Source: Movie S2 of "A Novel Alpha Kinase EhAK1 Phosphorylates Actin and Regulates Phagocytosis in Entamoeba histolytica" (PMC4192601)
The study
The authors ask whether EhAK1, an alpha kinase, has a role in how E. histolytica trophozoites deal with human red blood cells (RBCs). They use antibody staining, GFP-tagged proteins, antisense knockdown, a kinase-dead mutant and live imaging.

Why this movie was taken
It is the control, showing normal amoebae (lab strain HM-1) with labelled RBCs; a companion movie shows amoebae over-expressing the kinase-dead mutant. Green is CFSE, a dye loaded into the RBCs before mixing; the amoebae are not described as labelled. The grey relief image appears to be transmitted light (probably DIC), overlaid with the green channel. Single panel, 512 by 512 pixels, 105 frames, no printed clock or scale bar. The frame interval is not stated for this movie (3 s is given for the GFP-EhAK1 time-lapse, at 37°C); the scale is also unknown.

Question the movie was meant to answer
How do normal amoebae and labelled RBCs behave when they meet, and what, if anything, happens to the RBCs over time?

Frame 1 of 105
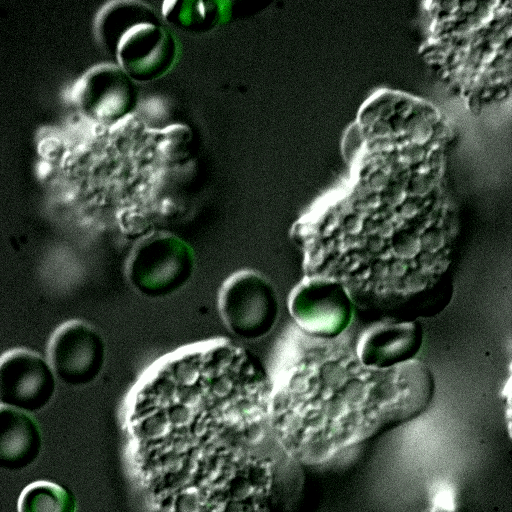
Entamoeba histolytica trophozoites are motile tissue parasites that feed on human cells, and here they share the field with CFSE-loaded red cells. From other work, the amoeba binds a red cell largely through its Gal/GalNAc lectin, and calcium-binding proteins and kinases then recruit actin to the contact. The membrane extends as a cup, closes into a phagosome, and the prey is degraded; trophozoites can also nibble pieces off living cells (trogocytosis). EhAK1 is being tested as one of these kinases, and this control asks what unmodified amoebae do. CFSE binds red-cell proteins, so it should follow the cargo whether swallowed whole or in pieces.

At the start, the amoebae, several red-cell diameters long, are packed with vacuoles, as expected of cells with heavy endocytic traffic. One pushes out a smooth, granule-free lobe, probably an actin-driven pseudopod, while another is knobbly with blebs. One red cell sits against the large upper amoeba, close to the amoeba below, and a second, folded or tilted, lies nearby; contact may have begun, but I see no convincing cup. Most red cells remain free, intact discs, unevenly labelled. No whole labelled red cell is evident inside an amoeba; the faint internal specks could be earlier-ingested material, autofluorescence or noise.

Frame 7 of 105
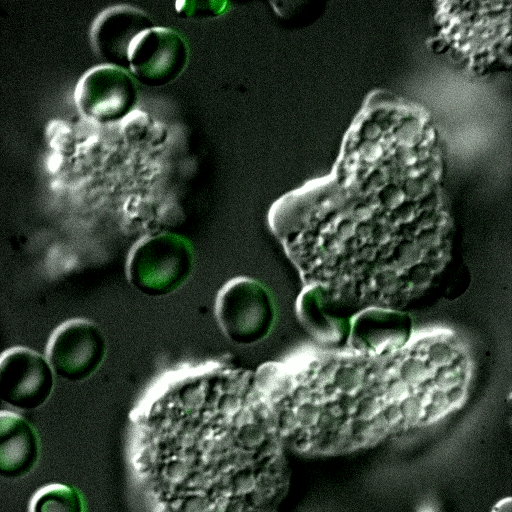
The amoebae now grip and deform red cells while continuing to crawl. The red cell against the upper amoeba goes abruptly from a rounded disc to a bent crescent between frames 2 and 3 and stays that way, one end held at the amoeba's edge. Its neighbour, wedged between two amoebae, puckers where it meets the lower one, with folds converging on a small patch. Free red cells keep their disc shape, so the cause is local rather than osmotic. Converging folds suggest adhesion and pulling at that patch, probably actin-driven, and could precede engulfment or nibbling; squeezing or tilting between the amoebae may contribute. No closed cup or detached labelled fragment is visible.

The lower amoeba's clear lobe advances and fills with vacuoles, as cytoplasm streams in behind the front. The upper amoeba forms blebs on its flank, then a broad clear lobe there, consistent with pressure-driven, bleb-like protrusion.

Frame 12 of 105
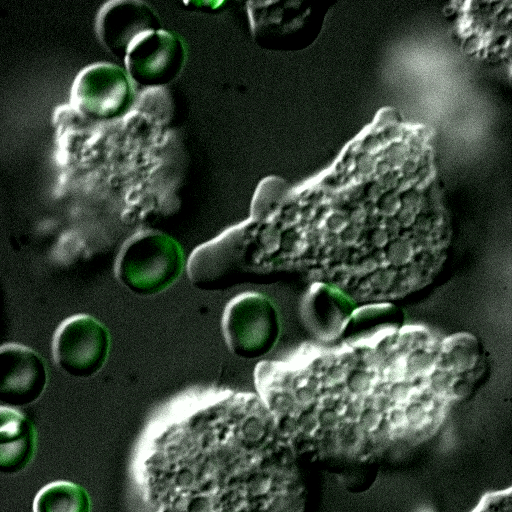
The upper amoeba drives a clear pseudopod toward a free red cell, probably by repeated blebbing: pressure pushes out granule-free cytoplasm, then vacuoles flow in behind. The lobe advances through bulging stages until frame 11, and its tip then nearly stalls just short of the red cell. As it slows, a fresh clear bleb swells on the flank, as if pressure found another weak spot in the cortex. That red cell stays round, so neither binding nor chemical attraction is shown.

The two held red cells change differently. The crescent reopens into a broader cup, so its bending was partly reversible, probably elastic recoil as the load eased or a tilt. Its neighbour loses its pucker and becomes a thin lens along the lower amoeba, which is blebbing at its far end. My earlier suggestion of sustained pulling at the pucker is therefore weaker; compression, tilting or early covering by the amoeba all fit. Both remain visible, with no clear swallowing or labelled bite.

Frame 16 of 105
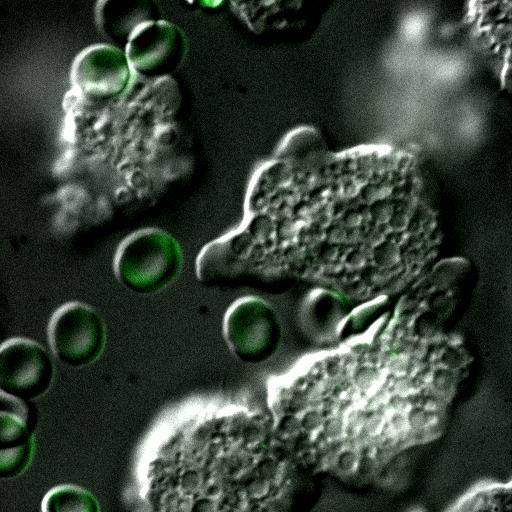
The lower amoeba redirects its protrusion beside the held red cell. A bulge rises at the red cell's far end in frame 13, becomes a clear lobe by frame 14, then extends along the upper amoeba as vacuoles flow in. The red cell meanwhile narrows from a lens to a tapered sliver, and a faint CFSE-bearing streak appears along the lobe's inner side. The lower amoeba may be drawing out part of the red cell, but squeezing, tilting or overlap could look the same. A small bright speck inside this amoeba in frames 15 and 16 could be ingested material, though I see no fragment detach, so it is not proof of a bite.

The upper amoeba abandons its stalled pseudopod, whose tip slips back slightly from the unbound red cell. Its flank bleb broadens, fills with vacuoles and is followed by another, while the upper corner pulls in, so cytoplasm is probably being redirected. Another amoeba crawls with a round red cell at its front, pushing or carrying it without visible engulfment.

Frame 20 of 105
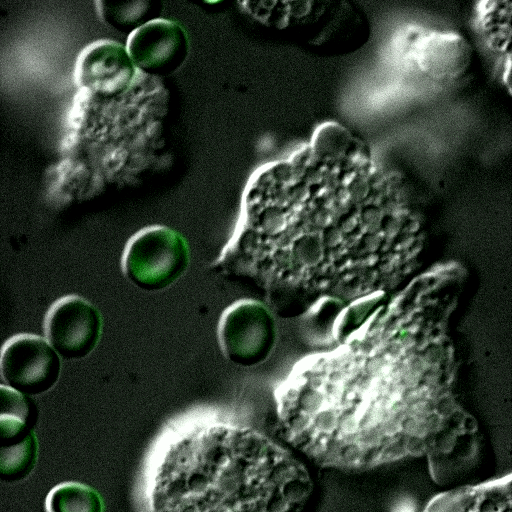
The upper amoeba gives up its old pseudopod and pushes out on the side facing the cup-shaped red cell. The old lobe shrinks to a pointed tip, probably by cortical contraction with the tip still adhering. From frame 18 a clear lobe bulges from its underside against that red cell, whose rim kinks at the contact. The lobe could be starting to cover its prey or simply bumping it, since blebs also form on the opposite flank.

The lower amoeba sends a second clear lobe from its far end, dividing its protrusion, while vacuoles fill the first. The red cell beside it broadens from a sliver into a wedge, which weakens my idea that it was being steadily drawn in. The CFSE-bright speck inside this amoeba shifts toward the first lobe and looks stronger, consistent with vesicle-borne cargo, but its origin was not seen.

The red cell at the other amoeba's front develops a ring-like centre, perhaps from local pulling or from amoeba surface overlapping it. No engulfment is visible.

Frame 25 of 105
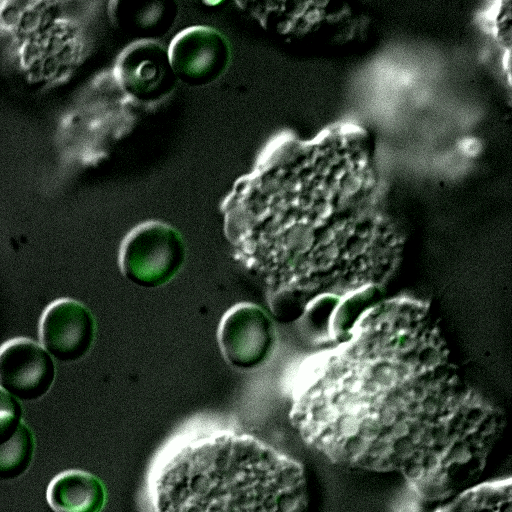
The amoebae retract old protrusions and reload their cytoplasm elsewhere, while the two held red cells stay outside. The upper amoeba swells a clear bleb on its upper flank by frame 21 and smaller ones along its taut side. Between frames 24 and 25 the pointed remnant of its old pseudopod disappears and that side rounds out, probably because an adhesion let go. Its underside lobe still presses near the cup-shaped red cell without wrapping it.

The lower amoeba withdraws its first lobe as vacuoles fill the second. The red cell beside it reopens from a wedge to a curved bean, so squeezing or tilting explains its narrowing better than ingestion. The CFSE-bright speck stays inside, source unknown.

The third amoeba's red cell and its neighbour shift together, as if pushed or towed. The ring sharpens and stays on that red cell as the amoeba body leaves focus, favouring a membrane dimple or attached vesicle over simple overlap.

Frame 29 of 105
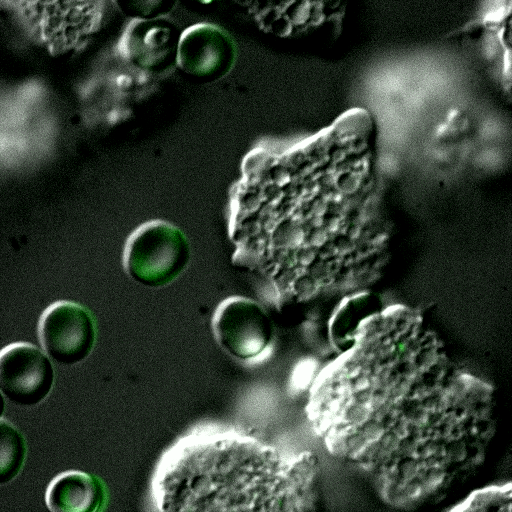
The contact between the two amoebae changes abruptly as one of the held red cells drops out of view. The cup-shaped red cell is crisp through frame 26, but by frame 27 only a blurred trace remains. Rapid uptake by the upper amoeba, displacement out of focus, or lysis could explain this. The upper amoeba does hold a faint CFSE patch toward this contact, but it was already there several frames before the red cell vanished, so it does not point to uptake. No cup closure or whole ingested cell is visible.

In the same step, the remaining red cell buckles, gaining creases and an angular outline, while one end stays pinched at the lower amoeba's edge. Its partner's departure probably changed the load on its flexible membrane skeleton. The persistent pinch favours local adhesion, though no fragment leaves.

The upper amoeba holds a clear bleb at its far corner; the lower one shrinks its lobe and blebs on the opposite flank. Its CFSE speck persists.

On the third amoeba's red cell, the ring slides off-centre, making my fixed dimple less likely than an attached vesicle or overlapping bleb.

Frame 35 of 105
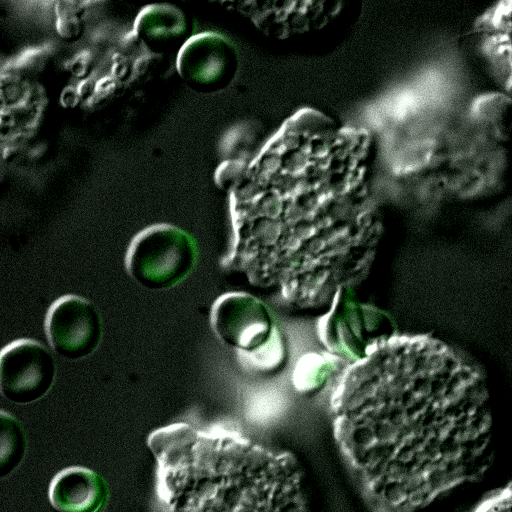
The two central amoebae now appear to stretch red cell membrane between them, which suggests strong local adhesion. As the lower amoeba withdraws its lobes, rounds up and draws back, the pinched red cell stays attached, with small refractile beads at the grip. From frame 32, pleats fan out from that pinch and a peak rises toward the upper amoeba. Tension from the retracting cortex on a well-anchored patch would do this, without active ingestion.

One pleated layer emerges where the blurred trace of the missing cup-shaped cell lay, and the CFSE between the amoebae roughly triples from frame 31 to 35 while a free red cell gets no brighter. The missing cell was therefore probably displaced out of focus rather than swallowed, and both red cells may now lie together. CFSE also appears from frame 33 on a refractile body beside the lower amoeba, but shifting focus could reveal it; I see no fragment detach. The lower amoeba's internal speck fades, probably by leaving focus.

The third amoeba's red cell loses its ring while similar rings sit on the amoeba, favouring an overlapping amoeba vesicle or bleb. The upper amoeba continues blebbing away from the contact.

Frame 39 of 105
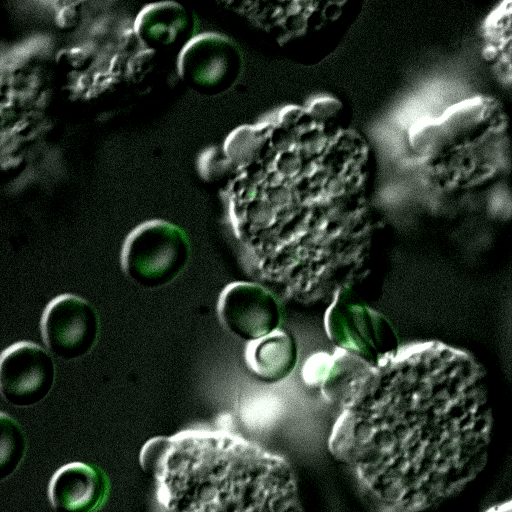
The two central amoebae keep the shared red-cell material, perhaps both cells pressed together, anchored at opposite ends, and it narrows into a spindle. The pleats, which fanned from the lower pinch, now run more nearly end to end, as expected if a soft membrane skeleton is stretched along one axis. The upper amoeba swells a row of clear blebs on its far side while its contact with the red-cell peak holds, so its rear may be towing the prey. The pull fits motility plus adhesion; no cup closes and no fragment leaves.

The lower amoeba stops merely rounding up: from frame 38 a clear lobe grows beside the pinch, reaching the CFSE-bearing refractile body by frame 39 as granules enter its base. The body loses nearly half its CFSE signal from frame 37 to 39, just as the lobe meets it, so covering or uptake may be starting, though overlap or a shift in depth would look similar.

Inside the upper amoeba, a CFSE speck brightens and drifts toward the blebbing flank, probably a vesicle carried by cytoplasmic flow and coming into focus. Nothing links it to the stretched red cell.

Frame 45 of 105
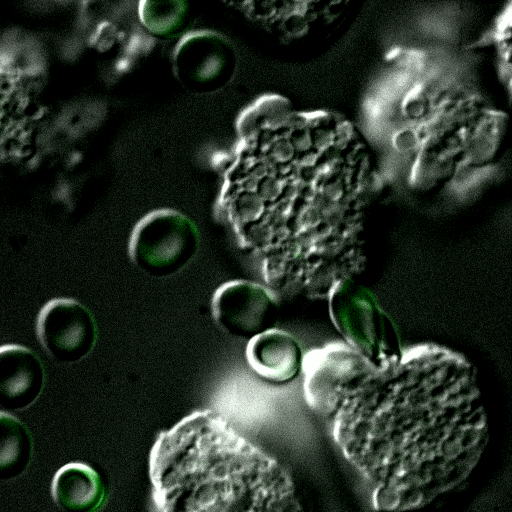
The lower amoeba spreads over the CFSE-bearing body beside its grip, the clearest candidate for covering or uptake up to this point. Its clear lobe swells beside the anchored end and fills with granules while the body's CFSE falls by about 95% from frame 37 to 45. The shared red-cell spindle and a free red cell keep roughly two-thirds of theirs, so the loss is local. The body's refractile edge still shows outside the lobe to about frame 45, and it could be pushed to another depth rather than swallowed.

The grip now sits in a notch between lobe and cell body. The notch could be the start of a cup, or cortex held back by adhesion while pressure expands the lobe; no closure or detached fragment is visible. The red-cell layers stay pleated toward the grip, but their upper peak rounds off, suggesting that tension there has eased and weakening my idea of towing.

Through frames 40 to 43, the upper amoeba's blebs merge into a thin clear rim as vacuoles move up behind; by frame 44 a new bleb bursts from one corner. Its bright CFSE speck vanishes by frame 41, probably leaving focus. The bottommost amoeba likewise expands a clear lobe, then fills it with granules. Free red cells remain intact discs.

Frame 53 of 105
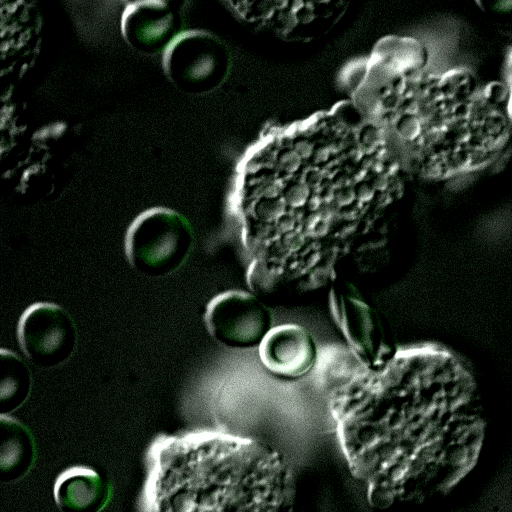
The two central amoebae keep hold of the shared red-cell material while the rest of their cortex remodels, and tension on the prey probably returns. The rounded upper end sharpens again by frames 52 and 53, reaching the upper amoeba as a narrow spindle, with its pleats still ending at the lower grip. The CFSE-labelled area shrinks by about 40% from frame 50 to 52 while a free red cell stays similar, so the prey has thinned or turned edge-on. Intermittent pulling through adhesive contacts fits best. As the lower amoeba's lobe shrinks and blurs, the notch around the grip opens out, so it was probably not an early phagocytic cup.

From frame 49 a bright refractile patch without clear CFSE appears inside the lower amoeba, just behind the grip. An object lying above or below the focal plane could produce it; the CFSE-bearing body overrun earlier is one possibility, but no entry was seen.

The upper amoeba fills its corner bleb with vacuoles by frame 48, then bulges toward its neighbour. A clear lobe appears at their meeting edge by frame 49, and the cells then abut or overlap. That neighbour comes into focus as it throws out several clear blebs, probably pressure-driven, and granules follow.

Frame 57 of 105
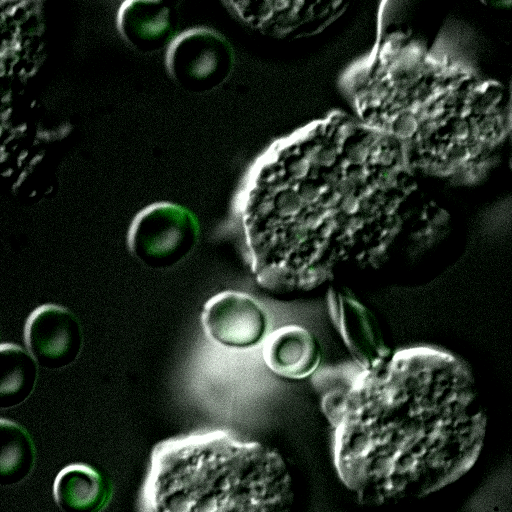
The lower amoeba keeps its tight hold on the shared red cell, and the gripped end now looks more like a constricted neck. The spindle stays taut, and small refractile beads, at least one carrying CFSE, still sit where the pleats meet the amoeba. They have been at this pinch, on and off, since about frame 33, so they mark a lasting attachment rather than a fresh bite. They could be red-cell membrane pinched into buds, an early step toward nibbling, or just tightly gathered folds; none is seen to detach. The same amoeba throws out a small cluster of blebs on the flank beside the grip in frame 56, and the bright patch inside it persists.

The upper amoeba pushes out a lobe past the red cell's other end from frame 55, and granules fill it by frame 57. A CFSE speck appears near its red-cell side in frame 54 and persists, with another near its neighbour by frame 56; vesicles moving into focus would explain both, and a bite was not seen. That neighbour sends a clear lobe rapidly away from the contact, while a sharp boundary emerges between the two cells, favouring abutting membranes over overlap.

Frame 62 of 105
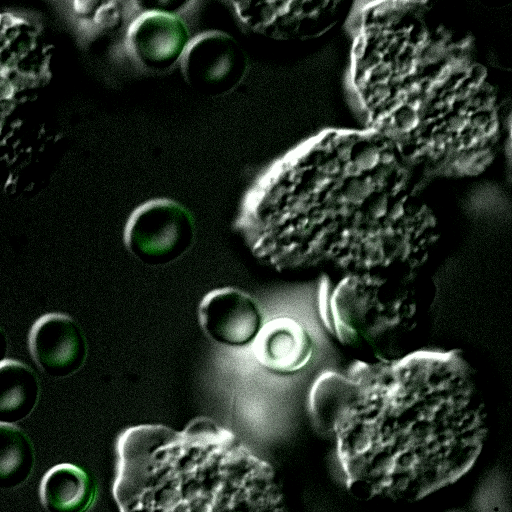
The upper amoeba drives a new lobe into the space beside the shared red cell, which is pushed aside and drapes over it. A clear lobe swells there by frames 58 and 59, granules enter by frame 61, and by frame 62 it nearly spans the gap to the lower amoeba. This clear-then-granular sequence again fits pressure-driven protrusion. CFSE-bearing membrane bows around the lobe's convex edge, the reverse of a cup closing around prey, so I see displacement rather than engulfment, though overlap hides part of the contact.

The pleats separate into two curved layers; they may be folds of one cell, or the red cell lost earlier may lie alongside. Their lower end thins to a CFSE-bearing tail still reaching the lower amoeba, so that attachment probably survives the load. The beads there are no longer distinct by frame 60, without a fragment seen entering, leaving budding unsupported.

The lower amoeba's flank bleb shrinks and re-forms, and the bottommost amoeba expands a clear lobe.

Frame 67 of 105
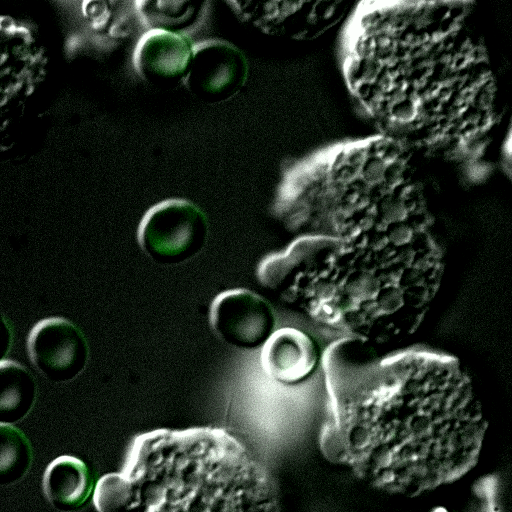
The upper amoeba overruns the shared red-cell layers, most of which are lost from view. Between frames 62 and 64 the advancing lobe takes over their space, and they shrink to a bright CFSE-bearing sliver along its lower edge. Free red cells stay sharp and labelled meanwhile, while CFSE between the amoebae falls by about three-quarters from frame 60 to 64, so the loss is local, not a general change of focus. A narrow CFSE-bearing bead stays beside the lower amoeba at frames 63 to 65, joined to the sliver by a faint strand, as if the two amoebae were drawing the prey into a dumbbell. The bead fades by frame 67 without being seen to break off.

The sliver thins by frame 66, and by frame 67 only a faint blurred trail remains, with refractile bodies and weak CFSE just inside the upper amoeba's margin. Drawing-in of a compacted or folded red cell would fit, so my reading of simple displacement is less secure. The prey could equally be trapped beneath the amoeba, since no cup closes and no CFSE-filled phagosome appears.

The same amoeba bursts a clear bleb from this lobe, which lengthens as granules follow. The lower amoeba pushes a clear lobe into the vacated gap. The bottommost amoeba's new bleb reaches a free red cell, which stays intact.

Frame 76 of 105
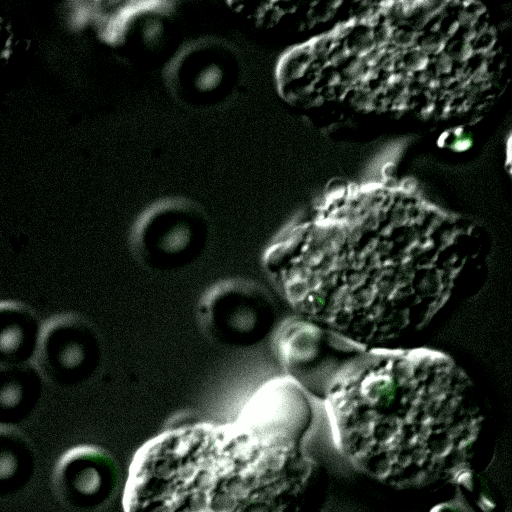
The lower amoeba now shows the clearest candidate so far for ingested red-cell material. A round, refractile, CFSE-bearing body sharpens within its granular cytoplasm at frame 76, at the spot where a bright patch has sat since at least frame 62. The amoeba's vacuoles sharpen in the same step and free red cells had already blurred between frames 73 and 75, so the focal plane has moved. The body was therefore probably there earlier, out of focus. A phagosome holding a compacted cell or fragment would fit, but its entry was not seen.

The red cell at this amoeba's clear lobe changes in the same step, from a ring to a blurred disc with a taut, tapering extension toward the junction of the two central amoebae. Because refocusing coincides, the tether may have existed below or above the earlier plane; stretching or early covering would explain it.

The upper amoeba keeps its CFSE-marked body near its margin without visible growth. It draws in its upper end, where small vesicle-like blebs appear, probably a contracting rear. The bottommost amoeba withdraws its bleb from an intact red cell, then bulges elsewhere. The free red cells dim together from frame 74 but remain round, so focus explains their change better than lysis.

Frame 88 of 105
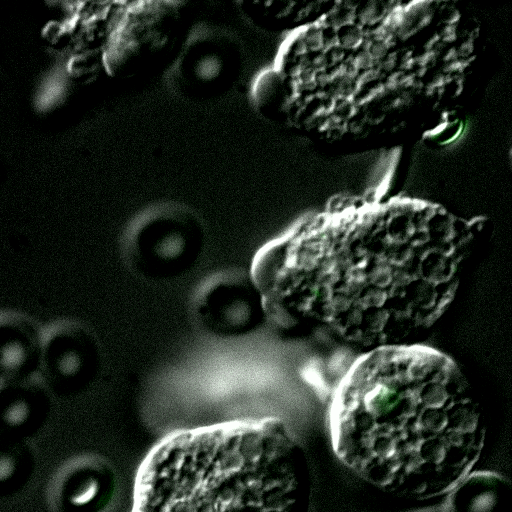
The lower amoeba carries its CFSE-bearing body through a change of shape, which strengthens the case for a phagosome. Through frame 82 the amoeba's clear front fills with granules. By frame 84 the front has pulled back and the cell rounds up, yet the body keeps its place among sharply focused vacuoles. At frames 78 to 82 it is about 0.6 of a free red cell's width, the size expected of a compacted cell or a large piece. By frame 88 its labelled width is down by about a quarter, but its CFSE gets no more concentrated, which fits refocusing better than condensing cargo. Its entry remains unseen.

The red cell at this amoeba's front keeps the teardrop shape it showed at frame 76, tapering into the junction between the two central amoebae, as adhesion with pulling would produce. Its disc is still recognisable at frame 83, then gives way to blurred knobs at the retracting edge by frame 84. These could be stretched remnants, but displacement out of focus or lysis also fits; no new CFSE-filled compartment appears.

The bottommost amoeba swings its lobe out of the focal plane. The upper one blebs beside a free red cell, opposite a pointed, tail-like end, suggesting polarised movement. Its CFSE speck does not grow. At the topmost amoeba's margin, a CFSE-bearing body opens into a crescent without being engulfed.

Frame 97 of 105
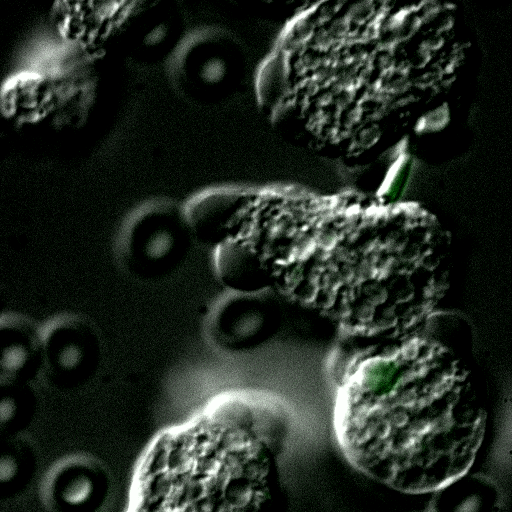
The lower amoeba becomes motile again while retaining its CFSE-bearing body, now the best case for a phagosome in this movie. The body regains its full labelled width between frames 89 and 92, so its earlier narrowing was probably focus. It is round, sharply bounded and CFSE-filled, and sharply focused vacuoles surround it in the same plane. It stays within the cytoplasm as the amoeba blebs on one shoulder by frame 90 and on the other by frame 93, and granules push toward its neighbour. Its softer outline at frame 97 is probably focus, not digestion, since its label is not lost. The blurred knobs merge with the amoeba's margin by frame 93, but no second CFSE compartment appears, so their uptake is unproven.

The upper amoeba loses its tail-like point by frame 91 and extends a clear lobe toward a free red cell. Granules fill the lobe's base by frame 97; another bleb has burst beside a second red cell by frame 96, and that cell shifts and tilts but stays intact.

CFSE becomes clear from frame 94 in the rod bridging the upper and topmost amoebae, so it is probably a red cell stretched or seen edge-on, with beads at its lower attachment. No fragment leaves it.

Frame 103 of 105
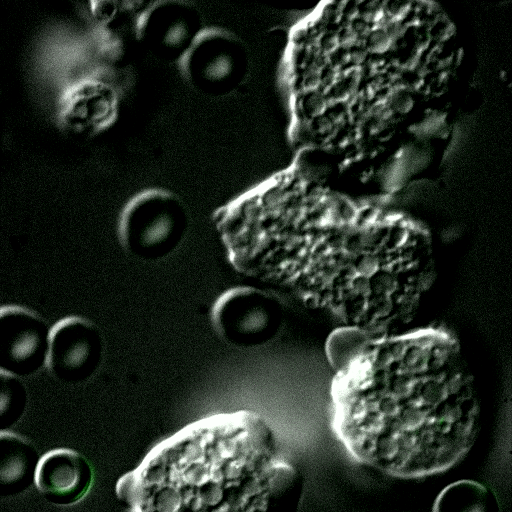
The upper amoeba abandons its advance toward the free red cells and turns toward the topmost amoeba. Its two clear blebs persist to frame 100, then flatten into an angular edge by frame 102 as vacuoles reach the margin. A new bleb occupies the facing side by frame 103. The topmost amoeba sends blebs into the same gap from frame 98 and granules follow, so both cells probably redirect cytoplasm through weak points in their cortex.

As the gap closes, the rod-like red cell broadens and pales from frame 102 into a sheet beside the topmost amoeba. Release of tension, tilting or early covering would fit; no cup or fragment is visible.

The lower amoeba's CFSE-bearing body narrows at frames 101 and 102 but stays labelled, then disappears at frame 103, leaving a bright patch in its place. Some free red-cell rims begin to sharpen in the same step, so a focus change explains this better than digestion or expulsion. The body had stayed in one plane with the amoeba's vacuoles and moved with them, which favours the interior, though a deep pocket in the surface cannot be excluded. Free red cells remain intact.

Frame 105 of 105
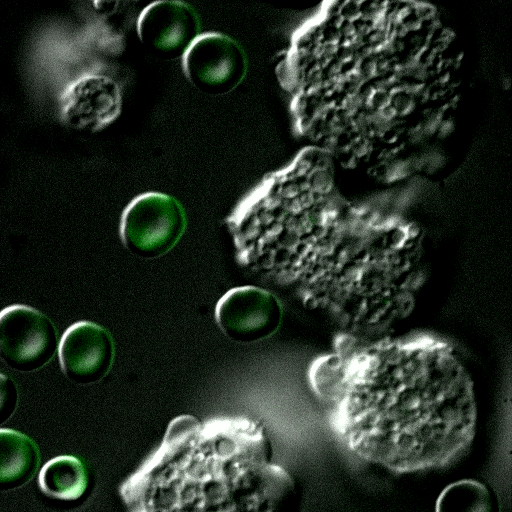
The amoebae are still blebbing and refilling at the end. The upper amoeba's clear bleb facing the topmost cell is packed with vacuoles by frame 105. The lower amoeba's shoulder bleb shrinks to a knob as a larger one bursts beside it, already holding a vacuole. The bottommost amoeba bulges on a new flank, so each cortex probably keeps yielding at fresh weak points.

Free red cells become strongly CFSE-positive together, which reflects refocusing into their plane, and confirms that they remain intact and loaded. At this depth the amoebae show only faint specks and no compartment matching a whole red cell. The lower amoeba's body stays out of view, but a bright patch remains where it lay, as before frame 76, so it is probably still there at another depth. The red-cell sheet beside the topmost amoeba shrinks to a blur at its margin, through covering, recoil or defocus.

Overall, these normal amoebae clearly grip, stretch and fold red cells. One probably holds ingested red-cell material, but no complete uptake or bite was resolved here.

